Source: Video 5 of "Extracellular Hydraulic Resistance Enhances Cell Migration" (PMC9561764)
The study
The authors film single MDA-MB-231 human breast cancer cells on 2D glass in ordinary medium (DMEM, about 0.001 Pa.s) or medium thickened with methylcellulose (1% MC, about 1 Pa.s), and test how actin, ion channels, water flux, vesicle trafficking and calcium bear on migration.

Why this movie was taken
It belongs to the calcium experiments. Cells were given 200 µM 2-APB (blocks the IP3 receptor) plus 40 µM CAI (inhibits store-operated calcium channels), or DMSO as control, in DMEM or 1% MC. Drugs were added 1 h before the viscous medium. The four panels are probably these four conditions, but they carry no condition labels and their order is not stated; the match to this experiment rests on the video number. Transmitted-light DIC, 10× objective, no fluorescent marker. One frame every 10 min; printed clock 00:00 to 05:00 (h:min). Scale bar 100 µm.

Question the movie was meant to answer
Does blocking intracellular calcium release and store-operated entry affect how cells move in ordinary and in viscous medium?

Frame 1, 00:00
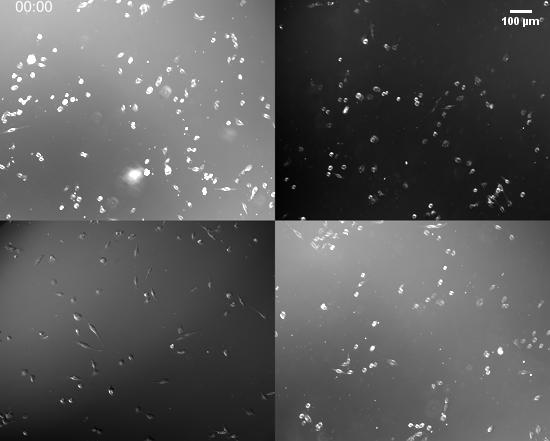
These are single MDA-MB-231 cells, mesenchymal breast cancer cells that crawl by pushing out actin-rich protrusions, gripping the glass through integrin adhesions and pulling the rear forward with myosin. Calcium helps coordinate this cycle. IP3 receptors release it from the endoplasmic reticulum, and in many cell types the emptied store activates STIM proteins, which open Orai channels in the plasma membrane. The released and incoming calcium can tune myosin contraction and adhesion turnover. 2-APB and CAI should blunt both sources, though neither is perfectly selective: 2-APB, for example, also affects store-operated and some TRP channels. The experiment asks whether cells still move without these signals, and whether the answer changes when the medium is about a thousand times more viscous.

At the start, the populations already differ in shape. Many cells in the two upper panels and the lower-right panel are compact and rounded, thick enough to give strong DIC contrast, with a minority elongated. The lower-left panel holds more spindle-shaped cells with long, thin processes, so more of its cells look spread and polarised. Rounding could reflect drug pre-treatment, incomplete spreading or poor health; the unlabelled panels cannot separate these, and one frame says nothing yet about motility.

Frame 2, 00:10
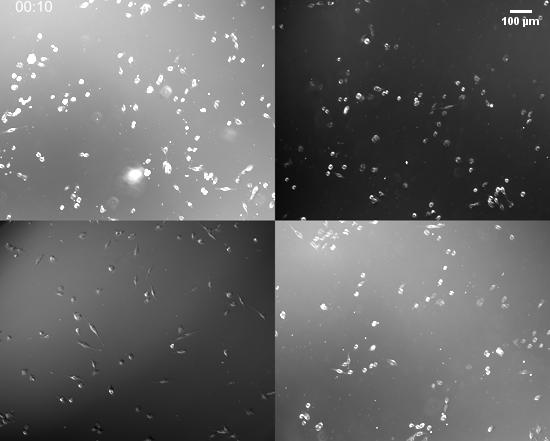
Most cells stay where they were over these ten minutes, as expected for crawling. MDA-MB-231 cells on flat substrates typically cover only tens of micrometres per hour, so one interval is too short for most to complete a cycle of protrusion, new adhesion and rear release. Rounded cells in the two upper panels and the lower-right panel keep nearly the same positions and neighbours, with only small changes in outline. That stillness cannot yet be assigned to calcium block.

The lower-left panel shows the clearest displacement. A rounded cell in its upper part appears to have moved about 50 µm, and a fainter one to its left seems to have shifted in a similar direction, while nearby spindle cells barely move. That is very fast for crawling, and the shared direction suggests loosely attached cells carried by fluid, though a ten-minute gap leaves their identities uncertain. If so, this is weak adhesion rather than motility. The anchored spindle cells keep their polarised shape.

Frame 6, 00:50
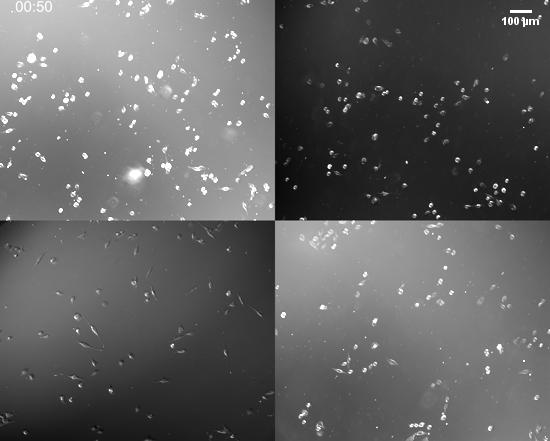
The cells now differ in how much they remodel. In the upper-right panel, neighbours are separating: the tight group in its lower right has loosened, cells near the upper edge have regrouped and elongated, and one cell lower down has stretched out a process. This looks like active crawling, with protrusion and rear release repeating within 40 minutes, although individual identities are uncertain in the groups.

Cells in the lower-right panel mostly hold position, yet their cytoskeleton is not frozen. A spindle cell at the upper left rounded up within ten minutes and stayed round, probably through myosin-driven retraction or entry into mitosis, though no division has followed. Another cell flattened, as in renewed spreading. Upper-left cells show little net travel.

In the lower-left panel, the loose round cell keeps a steady 55 µm per ten minutes, comes to rest against a spindle cell by 00:30 and stays there, while the fainter body drifts on at a similar pace. Such constant, parallel motion is transport by fluid, ended in one case by capture. Small debris also changes place between frames in both left panels but holds still in both right ones. The left pair is therefore probably in ordinary medium and the right pair in 1% MC; which row received the calcium blockers is still open.

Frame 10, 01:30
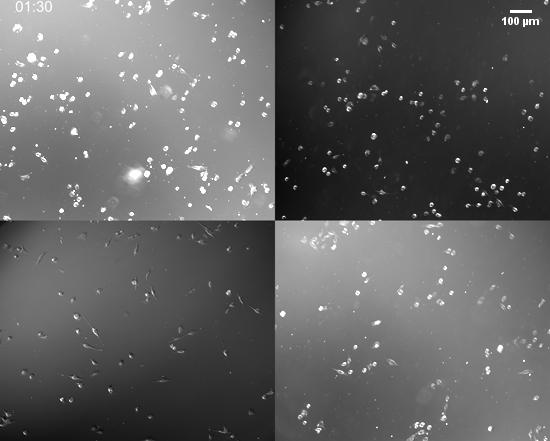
The anchored cells keep reshaping their cytoskeleton, but the change rarely becomes net travel outside the upper-right panel. In the upper-left panel, a rounded cell beside the large out-of-focus body stretches out between 00:50 and 01:00, and by 01:30 it has drawn out a long process, as in polarised spreading. Lower down, a process is lost between 00:50 and 01:00 and its cell stays compact, probably because myosin contraction outpaced adhesion. Spreading and retraction therefore both still operate here. Other rounded bodies appear abruptly in open spaces, one for a single frame, which fits loose cells carried by fluid rather than crawling.

Upper-right cells continue to rearrange by up to a few tens of micrometres, notably near the upper edge and in the lower-right group, consistent with ongoing crawling. Lower-left spindle cells remain polarised with little displacement, so elongation alone does not predict speed, and the faint drifting body in that panel comes to a stop by about 01:20. Lower-right cells mostly stay put, although a row at the bottom edge gathers into a tighter clump. The quiet lower-right panel, with its motionless debris, suggests that thick medium alone does not set how fast cells crawl, since the upper-right debris is equally still while its cells move.

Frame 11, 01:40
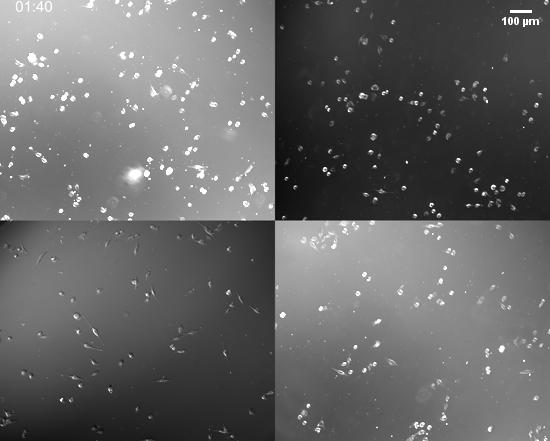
Loosely held and anchored cells separate more clearly over these ten minutes. In the upper-left panel, a bright, thick rounded body in open space left of centre vanishes, as does another near the upper-left corner, while their neighbours barely move. Loss that abrupt, with no trail or nearby spread shape to account for it, fits fluid carrying off unattached cells or clumps better than crawling. It therefore says little about calcium-dependent motility.

The anchored cells keep their cytoskeletal organisation. The cell that stretched beside the large out-of-focus body stays elongated in place, so its adhesions are probably holding against contraction without completing a migration cycle. Lower-left spindle cells likewise keep their polarity with little travel.

In the upper-right panel, cells make small shifts, mainly within the lower-right group, consistent with continued slow crawling. In the lower-right panel, a rounded cell in the upper left now has a compact partner beside it. That partner is the neighbour that lay just below it as a small cell with a fine process; the process is withdrawn by 01:40 and the cell rounds up, so this is retraction rather than a division.

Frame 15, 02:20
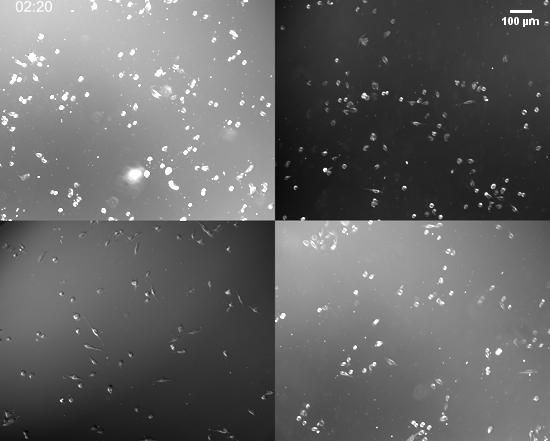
The upper-right cells keep converting protrusion into travel. A cell in the central-right group stretches into a horizontal spindle by 02:10 and stays that way, and another polarises near the centre. The spindle near the lower edge extends long processes at both ends until 02:10, loses the rear one by 02:20 and has shifted by about 25-30 µm since 02:00 in the direction of the other. That is a visible case of rear release following a leading protrusion, and it strengthens the case for active crawling here.

In the upper-left panel, a spindle cell in the lower right holds its long process until about 02:00, then draws it in; by 02:20 two compact bodies about 40 µm apart lie in its place, so two overlapping cells may have contracted apart. The cell beside the out-of-focus body extends, shortens and re-extends without leaving, so its cytoskeleton is working but gives no net travel. A thick rounded clump nearby seems to jump by more than 100 µm in one interval toward the lower left, if its identity is right, which favours passive drift.

Lower-left cells mostly stay put. So do most lower-right cells, but a spindle in the loose central group creeps about 10 µm and slides its front past a rounded neighbour. Slow cells are therefore not frozen.

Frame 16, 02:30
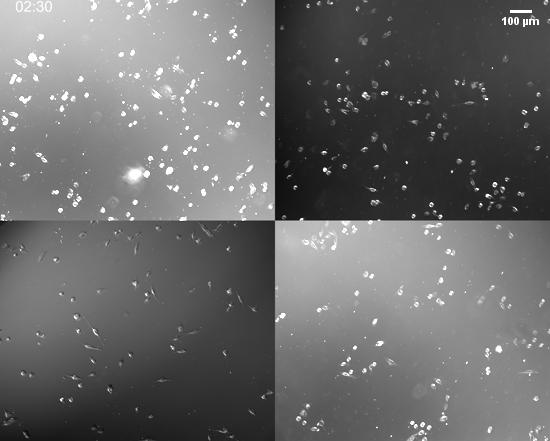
Rear release and advance are easiest to see in the upper-right panel over these ten minutes. The spindle near the lower edge shortens and thickens while its body moves about 15 µm further along the line of its remaining process, so its contraction is pulling the cell forward. A stretched cell near the centre becomes more compact and roughly triangular, also consistent with myosin pulling the rear in as adhesions release. The pair just below the spindle swings from stacked to side by side, and several other cells shift by about 10 to 15 µm, so attached cells here can still release and regrip.

Most lower-right cells, in contrast, hold both position and arrangement. The exception is the spindle in the loose central group, which gains about 10 µm, its front process now lying beyond the neighbour it is passing; even here protrusion and rear release can be coupled, only slowly. Lower-left spindles keep their polarity in place. In the upper-left panel, a thick, elongated body low in the field is replaced by smaller ones nearby, while most neighbours stay put; break-up or loss of a loose clump could explain this.

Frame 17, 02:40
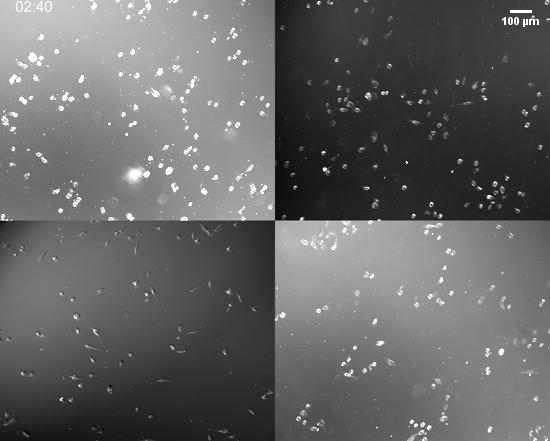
The former spindle near the lower edge of the upper-right panel makes the clearest advance: now short and compact, it moves about 27 µm in ten minutes in the same direction as before. Its long process is almost gone while its body speeds up, so elongation seems to precede travel here and contraction to deliver it. The horizontal spindle in the central-right group does the reverse, staying stretched while its body shifts by only about 10 µm, and the triangular cell near the centre stretches back into a spindle. Extension and retraction are thus out of step between neighbours, as expected when each cell runs its own adhesion and contraction cycle.

In the upper-left panel, a rounded cell low in the field elongates in place, so actin-driven spreading still operates without travel. A rounded body near the lower edge disappears while a pair about 70 µm away becomes a larger clump, and a blurred body appears nearby; loosely attached cells drifting or joining could explain this.

Lower-left cells keep their positions. Lower-right cells nearly do, the creeping spindle gaining another 10 µm, so whatever limits their travel slows the migration cycle rather than stopping it.

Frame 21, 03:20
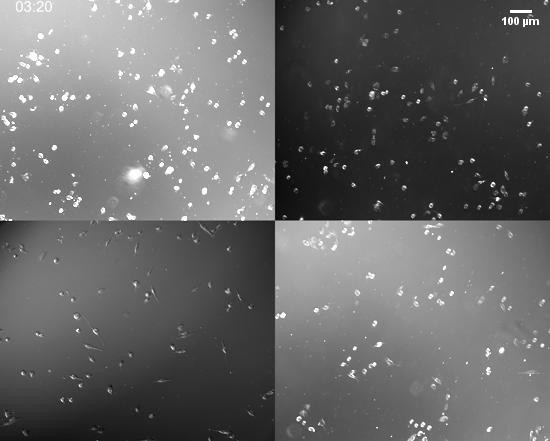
Upper-right cells keep cycling between spindle and compact shapes while changing position, so protrusion, adhesion and rear release remain coupled. The compact cell that had been the lower-edge spindle travels about 60 µm further in these 40 minutes, a sustained and directed run. By 03:20 the elongated cell near the centre has lost its earlier shape and place, the long spindle in the central-right group has tilted with little displacement, and upright spindles stand above that group and in the lower-right group. Identities are uncertain where cells crowd.

In the upper-left panel, the cell beside the out-of-focus body shortens by 02:50, then broadens into a wedge with a tapered tail from 03:00 onward. It has probably formed a wide actin-driven front, but it gains almost no ground. Elsewhere here, bodies appear and vanish in open space within one interval, fitting drift; one stays beside a pair from 03:00, perhaps settling.

A lower-left cell right of centre extends a process and moves only about 10 µm. Most lower-right cells barely move, yet the creeping spindle adds about 20 µm and has now covered roughly 50 µm since 01:30, ending beyond the neighbour it passed. Slow adhesion turnover or rear release may therefore limit these cells more than loss of protrusion does.

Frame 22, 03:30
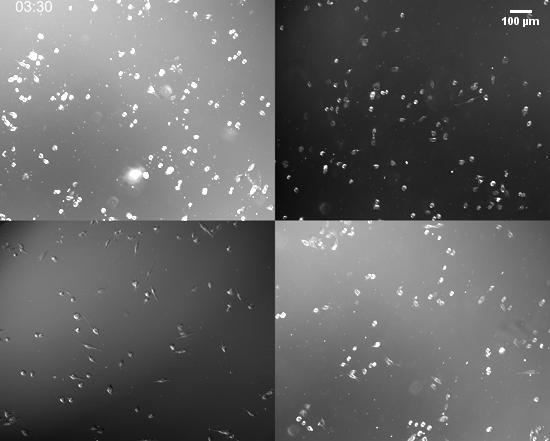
Contraction is the most readable activity over these ten minutes. In the upper-left panel, an elongated cell to the right of the out-of-focus body draws into a thick, round shape almost in place. This could be myosin-driven retraction or mitotic rounding, and one frame cannot separate them. The wedge-shaped cell keeps its broad front and tapered tail but gains no ground, so its adhesions still hold. Two neighbouring cells lower down come into contact, while a few bodies near the left edge vanish and a crescent-shaped one appears, again fitting loose cells being carried.

In the lower-left panel, a spindle left of centre loses the process at its lower end, leaving a small remnant at the old tip, while the process at its other end still reaches toward the round cell above. One end can thus give way while the opposite end holds, which polarises the cell without moving it. In the upper-right panel, the tilted spindle lengthens slightly and several cells shift by about 10 to 15 µm, consistent with continued crawling. Lower-right cells barely change.

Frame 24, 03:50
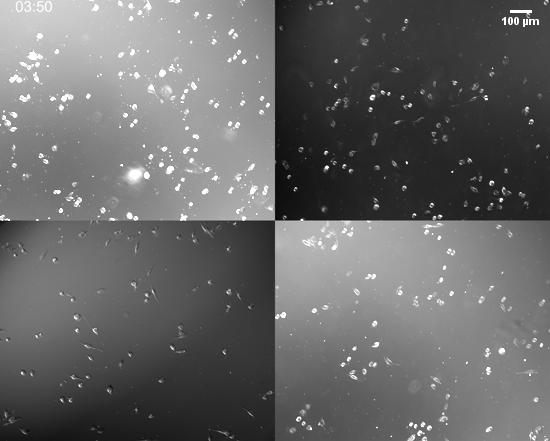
Retraction is the clearest activity in the lower-left panel. A thin spindle below centre and another to the right of centre draw into compact shapes by 03:40 and stay so, with little displacement. Contraction probably exceeded what their adhesions could hold, so even these slow, polarised cells can withdraw protrusions. The process joining a spindle left of centre to the round cell above it is thin but still in place.

Upper-right cells do the opposite. Near the centre, two cells become long horizontal spindles, and others above and below elongate, while neighbours shift position. Protrusion and adhesion turnover therefore continue almost four hours in.

In the upper-left panel, the recently rounded cell right of the out-of-focus body seems to lengthen again without dividing, which favours transient contraction over mitosis. A faint, filmy body travels almost 200 µm leftward in ten minutes, surely passive drift. Most lower-right cells hardly change. In both right panels, by contrast, a blurred, ring-like body near the lower-left corner tightens step by step into a sharp, rounded one with little sideways movement, as expected of a suspended cell sinking slowly onto the glass. That contrast supports thick medium on the right and ordinary medium on the left.

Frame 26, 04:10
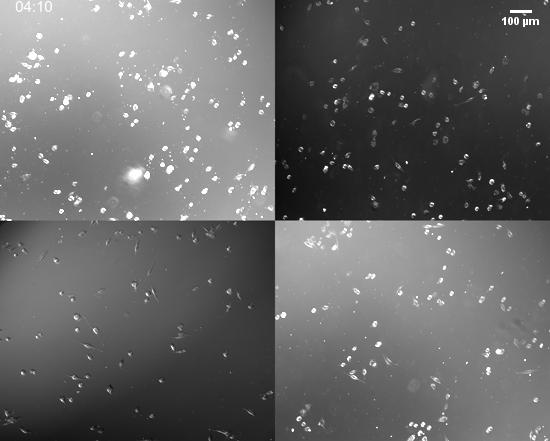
Retraction finally reaches the upper-left cell beside the out-of-focus body. It keeps its wedge shape and tapered tail through 04:00, then is compact by 04:10 with little displacement. Its adhesions probably yielded to myosin contraction, so retraction still works here without producing useful travel. Filmy or bulky bodies elsewhere in this panel last only a frame or two, consistent with drift.

Upper-right cells still couple shape change to movement. A close pair near the top edge separates progressively, from about 35 to 60 µm. Of the two central horizontal spindles, one draws in and is compact by 04:10, while the other keeps its elongated shape and moves steadily, covering about 25 µm in 20 minutes, so it is releasing its rear as fast as it extends its front.

In the lower-right panel, a large rounded cell becomes narrower and elongated by 04:10; respreading or early division could explain this, but no separated daughters are visible. The spindle that had crept past its neighbour now stays put and begins to lengthen its process. Lower-left cells barely travel, and the process left of centre that reaches the round cell remains, so its adhesions are stable.

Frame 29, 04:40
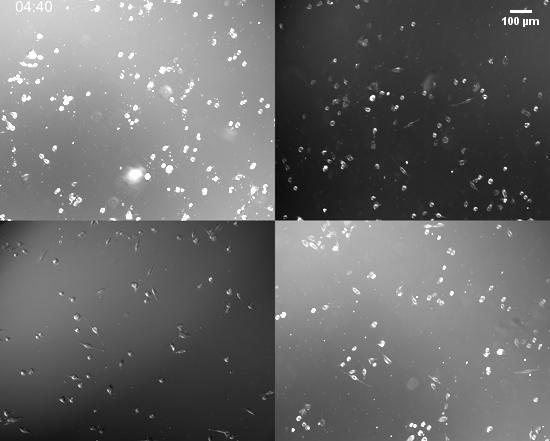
A lower-right cell now shows sustained protrusive activity. The spindle in the loose central group, which crept past its neighbour earlier, keeps its body in place while its process grows steadily, from about 60 to 90 µm between cell centre and tip. It points the way the cell had been moving, so this is probably polarised extension rather than a tail. A rounded neighbour shifts by only about 15 µm, two cells in the upper-left cluster resolve into separate ovals, and a nearby pair pivots about itself. Whatever restrains this population, its cells can still extend and rearrange contacts; travel remains the limited step.

Upper-right cells keep crawling. The spindle near the centre lengthens while its body moves about 25 µm, whereas the long spindle in the central-right group shifts by only about 10 µm, and the lower-right group regroups. The pair near the top edge has stopped separating, so movement there is intermittent.

Lower-left spindles mostly hold position, but the cell right of centre that retracted earlier now moves about 25 µm as a compact body away from its former process, so attached cells here can also travel. In the upper-left panel, an elongated cell near the right edge becomes compact, consistent with retraction.

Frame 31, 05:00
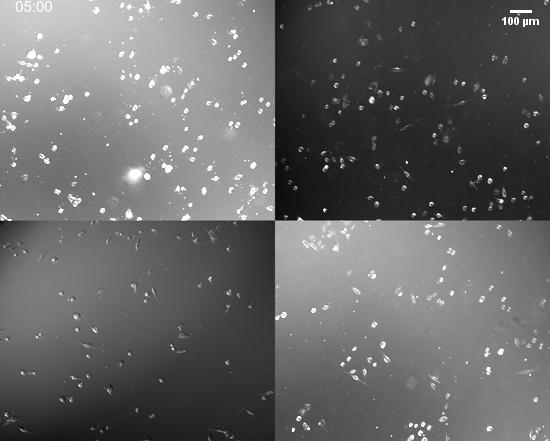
Upper-right cells are still completing migration cycles as the movie ends. The long spindle in the central-right group, nearly stationary for more than two hours, now advances by about 25-30 µm while staying elongated, so its rear releases as its front moves. The spindle near the centre moves as far, reaching about 75 µm since 03:50, and a shorter one lower down shifts by a similar 25 µm. A stacked pair near the bottom edge also pulls apart.

Lower-left cells are mostly anchored. One partner in a close pair swings out and back, the spacing varying between about 35 and 50 µm, and the compact cell right of centre continues its slow move. The process left of centre stays visible. In the lower-right panel, the process that had been growing stops lengthening and its cell stays put, so extension stalled before producing travel. Upper-left cells show little displacement beyond bodies appearing in open space, probably drift.

Over five hours, remodelling persisted in every panel, but travel did not. The median cell was displaced about 8-9 µm per hour in the upper-right panel, 6-7 µm in the upper-left and only about 4 µm in each lower panel. If the right panels hold the thick medium, as their still debris and slowly sinking cells suggest, viscosity goes with faster movement in the upper row and with no gain in the lower.

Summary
MDA-MB-231 cells crawl by pushing out actin-rich protrusions, gripping the glass and releasing and pulling in the rear. Calcium is known to help tune the contraction and adhesion turnover that link these steps.

Upper-right cells completed that cycle repeatedly. A tight group had loosened by 00:50; a spindle lost its rear process at 02:20 and then travelled about 60 µm from 02:40 to 03:20; another covered about 75 µm from 03:50 to 05:00.

Upper-left cells moved less and often remodelled in place. One beside the out-of-focus body elongated by 01:30, broadened into a wedge at 03:00 and retracted by 04:10, with almost no net travel.

Lower-left cells included many anchored spindles, some of which retracted by 03:40. Lower-right cells mostly held position, although one spindle crept about 50 µm between 01:30 and 03:20, then grew a long process that stalled by 05:00.

Loose bodies in the left panels were carried by fluid and are not evidence of motility. Two in the lower-left panel drifted about 50 µm per ten minutes, and one docked against a spindle by 00:30.

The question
Probably yes: the movie fits calcium block slowing cells in both media, but this rests on inferring the labels. Medium can be read from loose matter. In both left panels about a fifth of the small specks last a single frame; in both right panels none do, and blurred cells sink into focus over tens of minutes (for example 03:10-04:00). So the left panels are probably ordinary medium and the right panels 1% MC.

Median displacement over one hour was about 6-7 µm upper-left, 8-9 µm upper-right and 4 µm in each lower panel; more than a tenth of upper-right cells, but no tracked lower-row cell, exceeded 20 µm per hour. Supplemental Video 1, which shows the same left-right contrast in its sparse debris, gives about 6.5 µm left and 13 µm right. The upper row resembles that pair, so it is probably DMSO and the lower row 2-APB plus CAI. On that reading the drugs cut movement in both media and removed the gain seen in thick medium, without abolishing protrusion or retraction.

Assigning the rows by speed is partly circular, the upper-row difference is modest, and each condition has one field. Condition labels and replicates would settle it. The drugs' limited selectivity means the calcium source cannot be named.

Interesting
1. Viscosity-enhanced movement may need calcium. In other work, raised viscosity acts through actin remodelling, NHE1 and TRPV4 calcium entry to RhoA/ROCK (PMC13565556). Here the right-hand gain appears only in the upper row. Confidence is moderate to low, because 2-APB can also affect TRP channels; calcium imaging with selective Orai and TRPV4 blockers would separate these.

2. Calcium block may slow adhesion turnover rather than stop protrusion. The lower-right process grew from about 60 to 90 µm while its cell stayed put, and that spindle's earlier 50 µm took nearly two hours. In this cell line, lowering Orai1 reduces migration speed and Orai3 supports calpain activity (PMC8700618), so slow rear release is plausible. I am sure of the growth, less of the cause; paxillin turnover and traction imaging would test it.

3. Elongation does not predict speed. Lower-left spindles stayed largely anchored, and the long upper-right spindle hardly moved from 02:10 to 04:30, whereas a neighbour moved fastest after it had become compact. Confidence is moderate; single-cell tracking with adhesion and myosin reporters would test whether rear release is the switch.

